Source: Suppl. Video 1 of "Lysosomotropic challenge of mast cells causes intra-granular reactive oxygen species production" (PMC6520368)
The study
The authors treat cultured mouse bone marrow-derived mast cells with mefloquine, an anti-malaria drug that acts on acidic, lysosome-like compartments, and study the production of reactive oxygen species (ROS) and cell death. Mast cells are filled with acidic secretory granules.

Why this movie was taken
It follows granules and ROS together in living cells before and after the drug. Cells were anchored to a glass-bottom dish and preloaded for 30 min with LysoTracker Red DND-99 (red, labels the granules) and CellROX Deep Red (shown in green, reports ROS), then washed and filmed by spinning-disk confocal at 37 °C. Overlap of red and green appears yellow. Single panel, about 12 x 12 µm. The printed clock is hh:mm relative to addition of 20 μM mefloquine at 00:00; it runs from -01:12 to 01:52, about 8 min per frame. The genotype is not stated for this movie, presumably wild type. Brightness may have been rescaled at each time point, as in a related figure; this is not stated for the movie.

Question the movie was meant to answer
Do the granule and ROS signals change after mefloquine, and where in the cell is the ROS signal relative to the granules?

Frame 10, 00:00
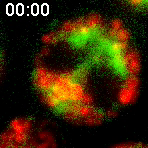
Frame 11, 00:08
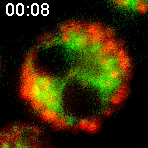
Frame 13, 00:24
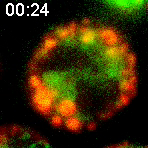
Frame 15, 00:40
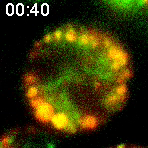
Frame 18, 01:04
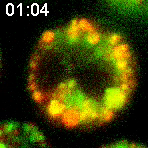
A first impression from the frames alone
CellROX switches from granule-poor cytoplasm to the granules within about 25 minutes, in a spatial order. Seen: before the drug, CellROX lies mostly in patches beside granules. At 00:16 several upper-rim granules carry both probes, at 00:24 the left flank follows, and by 00:32-00:40 nearly every resolved granule stands out in CellROX. The match then persists to the end. Display rescaling alone cannot change which structures are CellROX-rich relative to their surroundings. Inference: the drug promotes granule-associated oxidation or trapping of oxidised probe. The regional order could reflect different drug loading or granule chemistry, or simply a changing section.

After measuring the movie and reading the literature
ROS dye appears in mast-cell granules after mefloquine
In the one mast cell filmed whole, a ROS dye began to mark the acidic granules as well as the cytoplasm 16 to 40 minutes after mefloquine; the source paper already shows and quantifies this, and the suggested order around the cell is not established.

Tests that would settle the cause, namely a vehicle series, single-dye controls, raw 3D intensities and pre-oxidised dye, cannot be run on this material. Supplementary Video 2 carries cell-death markers only.

A mast cell is packed with acidic secretory granules. Before mefloquine, the ROS dye in the one whole cell filmed lies mostly in patches between granules. After the drug the granules themselves become visible in the ROS channel.

That change is real in this cell (1 of 1). The fine-scale match between granule and ROS images is 0.01-0.18 over 72 minutes before drug, then climbs from 0.12 at 8 minutes to 0.66 at 40 minutes and stays at 0.57-0.68; rotated images never exceed 0.30. It survives removal of the cell's radial profile, so it is more than two rims lining up. Linear rescaling cannot produce it. LysoTracker bleed predicts the opposite timing. Bleed in the other direction may inflate late values, but the ROS image itself becomes granular.

It is not a switch. The granule mask holds 27-36% of the ROS signal before drug and 36-44% from 32 minutes; cytoplasmic patches last to the end. Positive granules rise from 13/44 and 18/50 to about 70%, for example 31/44 at 24 minutes and 29/42 at the end.

Nor does the movie show it to be general. Of three cut-off neighbours none is a clean repeat: one matches only in the last two frames, one matched already before drug in its single usable frame, and one gains ROS spots that mostly lie apart from its LysoTracker spots. The last case runs against the reading, although damaged granules that have lost LysoTracker could look like this.

The order is not established. At 16 minutes the upper-left sector leads by correlation (0.69), but positive-granule counts there are 2/5 against 7/8 at lower right. At 24 minutes every sector has risen and the left flank is not a separate second step.

The source paper, PMC6520368, reports the main result: Fig. 1c shows this cell, and Fig. 1d plots rising colocalization in 800-1000 cells, significant at 24 minutes. Its inhibitor experiments used another probe in whole-cell cytometry. They support drug-induced ROS but do not place it. Whether ROS is made in the granules, or dye oxidised elsewhere is trapped there, is untested. The finding is genuine for this cell and already published; the only addition, spatial order, fails its own count.

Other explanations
1. Dye oxidised elsewhere is trapped or redistributed to granules (about 35% as main cause). For: green cytoplasmic patches precede the drug and persist. No direct test; needs dye oxidised beforehand.
2. LysoTracker bleed into the far-red channel (under 5%). Against: no match when LysoTracker is brightest; the bottom-left neighbour has green spots without red.
3. CellROX bleed into a red channel amplified as LysoTracker fades (about 25% contribution to late matching, about 5% for onset). Against: green itself becomes granular; red/green in green-rich pixels spans 0.48-1.40 at 01:52. Single-dye controls are missing.
4. Display scaling alone (under 3%): linear scaling leaves correlation unchanged. Red saturation of 2-9% of cell pixels and black clipping affect contrast.
5. Section or shape change. Granules look more peripheral after drug, and the rotated control rises to 0.17 at 00:32, but radial-profile removal leaves the onset: about 7% as main cause of matching. About 70% that sampling or section explains the apparent order.
6. Time or illumination rather than drug (about 7%). The 72-min pre-drug record argues against it; a vehicle series is missing.

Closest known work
PMC6520368 (source; opened): same movie, same claim, quantified in 800-1000 cells. It lacks a granule-by-granule or regional onset, which is the only part left, and that part is not established here. PMC5711769 (opened at passages): mefloquine raises ROS in human lung mast cells by cytometry; no localisation in the passages read. PMC13103083 (opened at passages): trifluoperazine, granule permeabilization, bafilomycin block; no CellROX localisation in the passages returned. PMC9804232 and PMC8630627: abstract openings only, not tests.

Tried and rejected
Automatic circle masks failed in frames 4-9 and 15-17; those sector values were discarded and circles refitted, with some pre-drug fits still off-centre. Peak-versus-ring contrast per granule was too noisy to date single granules (medians -0.03 to 0.08 before, 0.03 to 0.10 from 00:24, overlapping). Three filter scales kept the upper-left correlation lead at 00:16 (0.61-0.77), but counts did not support it. Neighbours were tested as repeats: none gave a clean onset, one ran against. Granules could not be followed across 8-min gaps.

